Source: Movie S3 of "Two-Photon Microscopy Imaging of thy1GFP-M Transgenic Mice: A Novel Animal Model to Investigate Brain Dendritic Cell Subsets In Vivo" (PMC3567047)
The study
The authors image the brain surface and upper cortex of living adult (3–6 month-old) thy1 GFP-M mice through a cranial window. The line was engineered to express green fluorescent protein (GFP) in about 10% of neurons, but its first description mentioned occasional unidentified fluorescent mononucleated cells. The authors ask whether GFP-positive non-neuronal cells can be found and characterised.

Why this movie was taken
It is part of the basic in vivo description, here inside the brain parenchyma, with no experimental treatment described. Green is GFP; with this imaging, apical dendrites, spines and tufts of labelled neurons can also be visible in the upper cortical layers. Single panel, green only. Each frame is a maximum intensity projection of optical sections taken at 2 µm z-steps. The printed clock runs from 0.00' to 6.75' (minutes) over 46 frames, so about 9 s per frame if evenly spaced. No scale bar; exact depth and skull preparation are not stated for this movie.

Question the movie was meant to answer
How do GFP-positive non-neuronal cells in the brain parenchyma behave over several minutes, in shape and in position?

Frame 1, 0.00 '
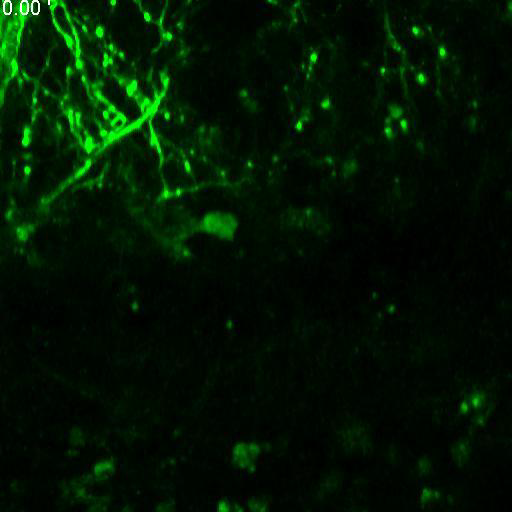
The upper cortex of a living adult mouse is seen here through two populations that may share one transgene. The thy1 promoter drives GFP in roughly a tenth of neurons, and the labelled pyramidal cells send apical dendrites up to branch in the superficial layers. A thick dendrite with thinner side branches crosses the tissue, studded with bright dots that are probably spines, varicosities or neurites cut across by the optical sections. Over minutes such dendrites normally keep their place, so they serve as landmarks.

Just beyond the dendritic branches lies a different kind of cell: a compact, evenly filled body, dimmer than the dendrites and without the tapering, spiny branches of a neuron. It abuts a fainter, unevenly filled patch, bordered by an oblique band that ends in small irregular tips. Only a short dim stub at the body's edge looks continuous with it; the patch and band could be its protrusion, a neighbouring cell or a vessel-associated process. The compact body would suit a leukocyte. Microglia or a perivascular cell remain possible, and one frame cannot show movement or which end leads. Dim rounded clusters farther away could be similar cells or out-of-focus neuronal pieces.

The recording now tests whether this cell holds its ground, as microglia usually do while their processes survey, or crawls through the parenchyma by reshaping its whole body.

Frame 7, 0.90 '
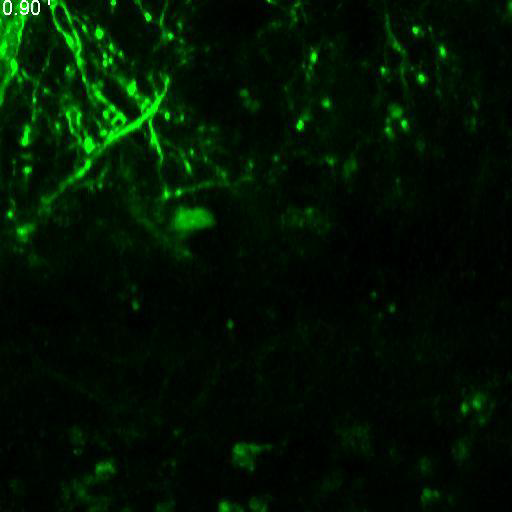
The GFP-positive cell is crawling. In under a minute its whole body shifts by about two-thirds of its own length, while the dendrites beside it stay in place, so this is migration rather than tissue drift. A short dim protrusion reaches ahead of the body and the cell fills it. By about 0.60 the front nearly stalls while the rear keeps drawing in, leaving a compact oval. This is what amoeboid movement looks like: actin probably pushes out the protrusion, and myosin contraction probably pulls the rear after it. Such speed favours a motile leukocyte, since microglial bodies in young adult cortex move little (slice imaging, PMC13365027), but the label cannot identify the type.

The faint patch, the oblique band and its irregular tips stay behind as the body moves onto them in projection, and they keep their outline wherever the cell has not covered them. They are therefore probably a separate structure, perhaps another cell or a vessel-associated process, and not the crawling cell's leading edge.

A distant clustered cell keeps its body still. Its side projection, already faintly present at the start, is somewhat brighter now, which is not clear evidence of growth.

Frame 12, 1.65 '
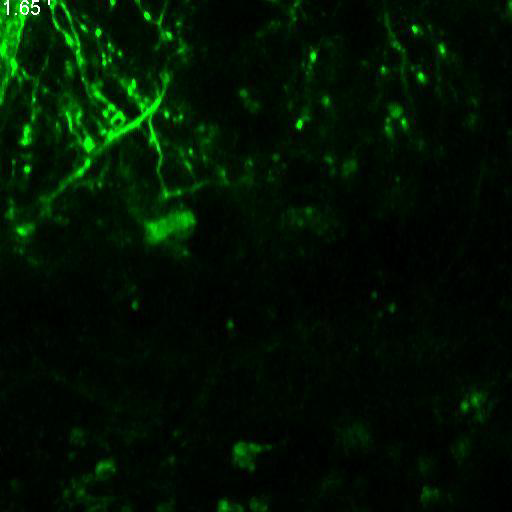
The cell keeps crawling, but its front now outruns its rear, so it stretches from a compact oval into a slanted bar about a third longer. Its outline also covers about a third more area at similar brightness, so the cell has probably spread or tilted into the image plane as well as lengthened. The rear follows at a steady pace while the front advances in uneven spurts. A narrow, tapered tip appears first, then fills out into a broad, blunt leading end, probably as actin pushes membrane forward and myosin squeezes the contents in behind. The body moves roughly 0.6 of its starting length in 45 s. If it is 10–15 µm long (a guess, without a scale bar), that is about 8–12 µm/min. Blood-derived CD45-positive cells average 7.7 µm/min in infected mouse brain (PMC9765297), so this is a leukocyte-like pace and too fast for a resting microglial body.

The faint oblique band and its tips stay put as the cell moves over them, supporting the view that they are separate. The cell is stretched across this band, not along it, so the band does not appear to be its track. The dendrites and the distant clustered cell hold position, and that cell's side projection persists, so motility differs among the GFP-positive structures.

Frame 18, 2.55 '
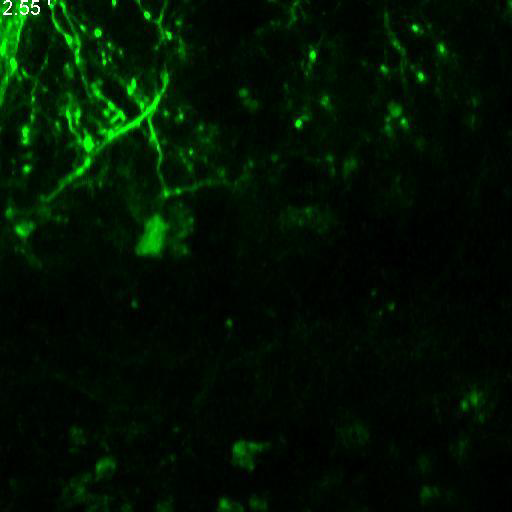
The crawling cell now pulls in its stretched end and swings its long axis, so that it points away from the dendrites. The arm beneath the dendritic side branch thins and withdraws into the body by about 2.10'. Meanwhile the opposite end broadens and pushes a shorter distance into dark parenchyma. The body nearly pauses around 2.10–2.25, then moves on as a compact, blunt wedge, about a fifth shorter than the bar. Contraction probably dominates this phase, with myosin emptying the long end while a smaller actin-driven push sets the new heading. Stretching followed by shortening fits amoeboid crawling, in which front and rear need not move together.

The dim, granular patch comes back into view where the withdrawn end lay. It has the same place, outline and brightness as before the cell crossed it, so it is a standing structure uncovered again, and the cell has left no visible membrane behind. The cell probably passed above or below it, since the projection merges depths. The dendrites and the distant clustered cell keep their places, so the shift is again the cell's own.

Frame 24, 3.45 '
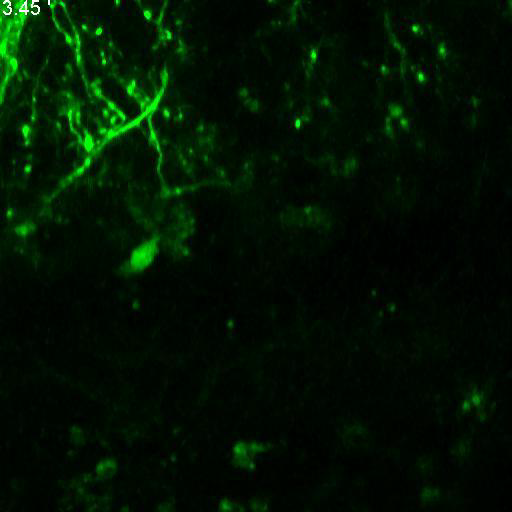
The crawling cell now settles which way its front will go. By 2.70–2.85 its blunt leading edge has split into a broad lobe and a smaller spur on the other corner. The broad lobe fills with cytoplasm while the spur is absorbed by about 3.00–3.15, and the cell turns into a slanted spindle along the winning lobe. Competing protrusions are familiar in amoeboid leukocytes: in neutrophils, rival fronts are thought to compete for dominance through inhibition that spreads across the cell (PMC10553818). The body moves roughly half its length in 54 s, somewhat slower than its earlier run.

By 3.45 the cell tapers to a narrow rear, while a dim veil spreads ahead of the body. The veil is probably a new thin protrusion, and the narrow rear resembles a contracting uropod.

The granular patch and faint oblique band keep their place and outline as the cell draws clear, as expected of a structure the cell merely passed. The dendrites and the distant clustered cell stay put.

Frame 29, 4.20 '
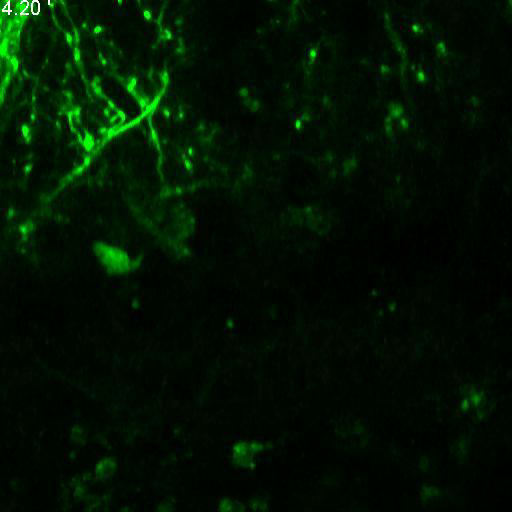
The crawling cell moves itself through a narrow waist into its new front and turns as it does so. The dim veil ahead of the body does prove to be a protrusion: it fills into a rounded lobe by 3.60, is more than half the size of the old body by 3.75 and larger than it by 3.90. For about 20–30 s the cell is a V of two lobes joined at a cleft. The front then swells and pushes a blunt tip back toward the level of the dendrite, while the rear lobe empties to a thin, curved tail by 4.20.

This looks like cytoplasm driven forward by rear contraction, probably myosin-based, with the tail resembling a uropod. The waist could mark a tight gap or an unlabelled obstacle, or simply the cell's own constriction; it is not division, since the lobes stay joined and one drains as the other grows. The body covers over half its length in 45 s, its fastest stretch so far, because moving cytoplasm from lobe to lobe relocates most of the cell at once. The dendrites, oblique band and distant clustered cell hold their places.

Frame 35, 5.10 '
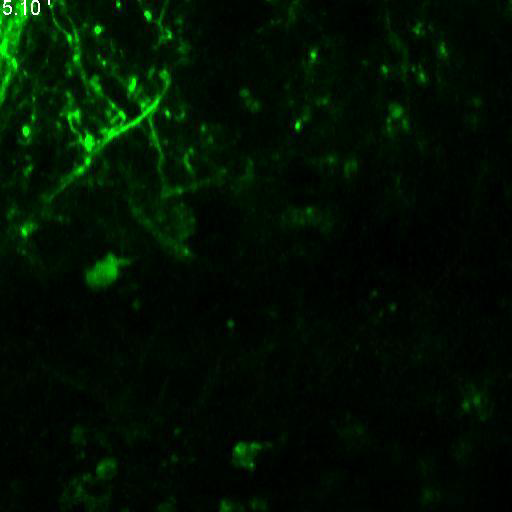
The crawling cell abandons the front it had aimed back toward the dendrite and turns onto a new one. Its body stays nearly in place from 4.20 to about 4.65, while a small bulge appears on its flank at 4.50, facing away from the dendrite. By 4.80 that bulge is a full lobe and the old tip is shrinking. By 4.95 the old tip is largely absorbed, and by 5.10 the body is a compact oval centred on the new lobe. Cytoplasm has apparently been redirected into a newly chosen front, as when two actin-driven protrusions compete, although a bleb pushed out by pressure could also start such a bulge.

The thin tail lasts through the whole turn, trailing on the side nearer the oblique band and drawing in only slightly. The rear thus seems more stable than the front, strengthening the uropod reading. The turn slows progress: the body shifts only about a third of its length in 54 s, its slowest interval so far. Nothing visible marks an obstacle or cue, so the cell may simply be exploring. The dendrites and distant clustered cell hold their places.

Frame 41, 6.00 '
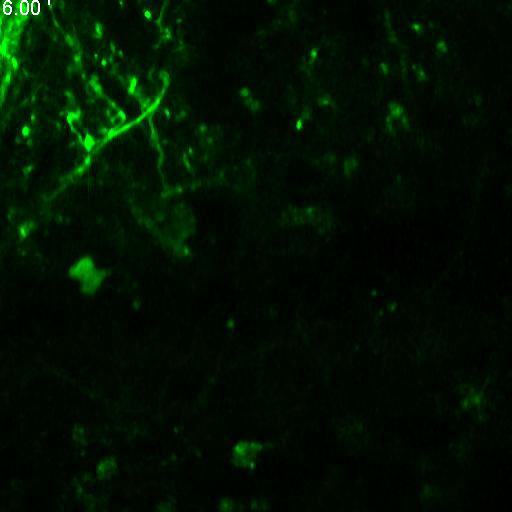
The crawling cell loses its polarity and then rebuilds it on a new heading. Between 5.10 and 5.40 the body is still carried forward while its thin tail is drawn in almost completely, leaving a blunt block with no clear front or rear. This tempers the earlier note: the uropod-like tail outlasted one turn but was not permanent.

At 5.55 a knob rises from the corner facing the lower end of the thick dendrite. By 5.70–5.85 it is a rounded lobe about 40–50% brighter than the lower body, probably because cytoplasm has gathered there or because it lies nearer best focus. The opposite flank narrows to a short point, perhaps a new rear. By 6.00 the lobe spreads sideways while a lower corner persists, so the heading may not be settled. The smooth knob could begin as a pressure-driven bleb or an actin-driven pseudopod; GFP filling cannot distinguish them.

The body shifts only about 0.4 of its length in 54 s, and more than half of that comes before 5.40. It then slows as the knob forms, so repolarising again costs it speed. The dendrites, oblique band and distant clustered cell stay put.

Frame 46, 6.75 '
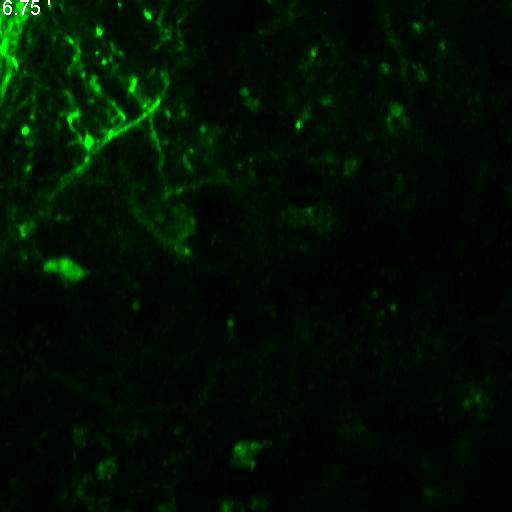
The crawling cell commits to the front it had begun to rebuild and sets off again, further from the oblique band and toward the lower end of the thick dendrite, which it has not yet reached. The rear moves more at first: from 6.00 to about 6.30 the lower corner and pointed flank draw in, packing the cell into a wedge while its front advances about half as far. A narrow spur appears at 6.45, lengthens quickly by 6.60 and fills into a blunt head by 6.75, leaving a stretched body with a tapered rear. Probably myosin contraction gathers cytoplasm that then enters an actin-driven or bleb-started protrusion. The body shifts about 0.6 of its length in 45 s, regaining its earlier pace now that one axis dominates.

Over the recording, this cell repeatedly stretched, shortened and turned as it crossed stationary parenchyma, while the distant clustered cell kept its place and projection. That supports a motile, leukocyte-like cell, though GFP alone cannot establish its lineage.

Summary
Two kinds of GFP-positive structure share this cortex: neuronal dendrites that hold their places and a compact cell that crawls past them. The cell moves by reshaping its whole body, as amoeboid cells do; actin-driven or bleb-started protrusions and myosin contraction are the probable engines. It advanced to 0.90, stretched into a bar by 1.65, then withdrew the long end and swung its axis by 2.55. It split its front at about 2.70–2.85 and kept one lobe. From 3.60 to 4.20 cytoplasm passed through a narrow waist into a new front, leaving a thin tail. A flank bulge replaced that front between 4.50 and 5.10. The cell absorbed nearly all of its tail by 5.40, rebuilt a front from 5.55, and drove forward again at 6.45–6.75. It was fastest while pouring from lobe to lobe (3.45–4.20) and slowest while replacing that front (4.20–5.10). Its net travel was about four starting lengths. A granular patch with an oblique band, crossed by the cell in projection, and a distant clustered cell with a side projection were both present from the start and stayed put.

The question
One GFP-positive, non-neuronal-looking cell changes shape continuously and migrates through the parenchyma. The frames at 0.00, 1.65, 3.45, 5.10 and 6.75 show this clearly, because the cell shifts steadily against dendrites that dim somewhat but do not move. The movie therefore answers the question clearly for this cell, but only partly for the population: there is one crawler, and the clustered cell that stays in place may not be the same type. In the study's thinned-skull recording similar cells also migrate and reshape, so opening the skull is unlikely to be what makes such cells move. Cell identity is not answered; motility favours a leukocyte over a resting microglial body, but no lineage marker is present, and microglial bodies can become mobile in aged or prion-infected brain (PMC13365027). Absolute speed is unknown without a scale bar; if the cell matches the roughly 12–16 µm cells of the thinned-skull recording, its net speed is about 7–10 µm/min. The projection hides movement in depth and any relation to vessels.

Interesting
1. The crawler repeatedly rebuilds its front, yet its net displacement is about 86% of its path length, a nearly direct course. Guidance by a cue or an unlabelled structure could bias the choice of front, or this may be chance in one cell. Confidence: high for the path in projection, low for guidance. Test: three-dimensional tracking of many cells with vessels labelled, plus chemokine-receptor blockade.

2. The cell starts in a round space that, once vacated, is darker than the tissue around it and is bordered by the granular patch. An unlabelled vessel or perivascular space could look like this, so the cell may have begun beside or within one; a labelling gap would look the same. Confidence: moderate for the dark space, low for a vessel. Test: repeat with vessel wall and lumen labelled.

3. The clustered cell keeps its body still while holding out a projection, so GFP-positive cells may include a resident type. Confidence: moderate for the behaviour, low for the type. Test: longer imaging, then staining the same cells for Iba1, CD206 and CD45.

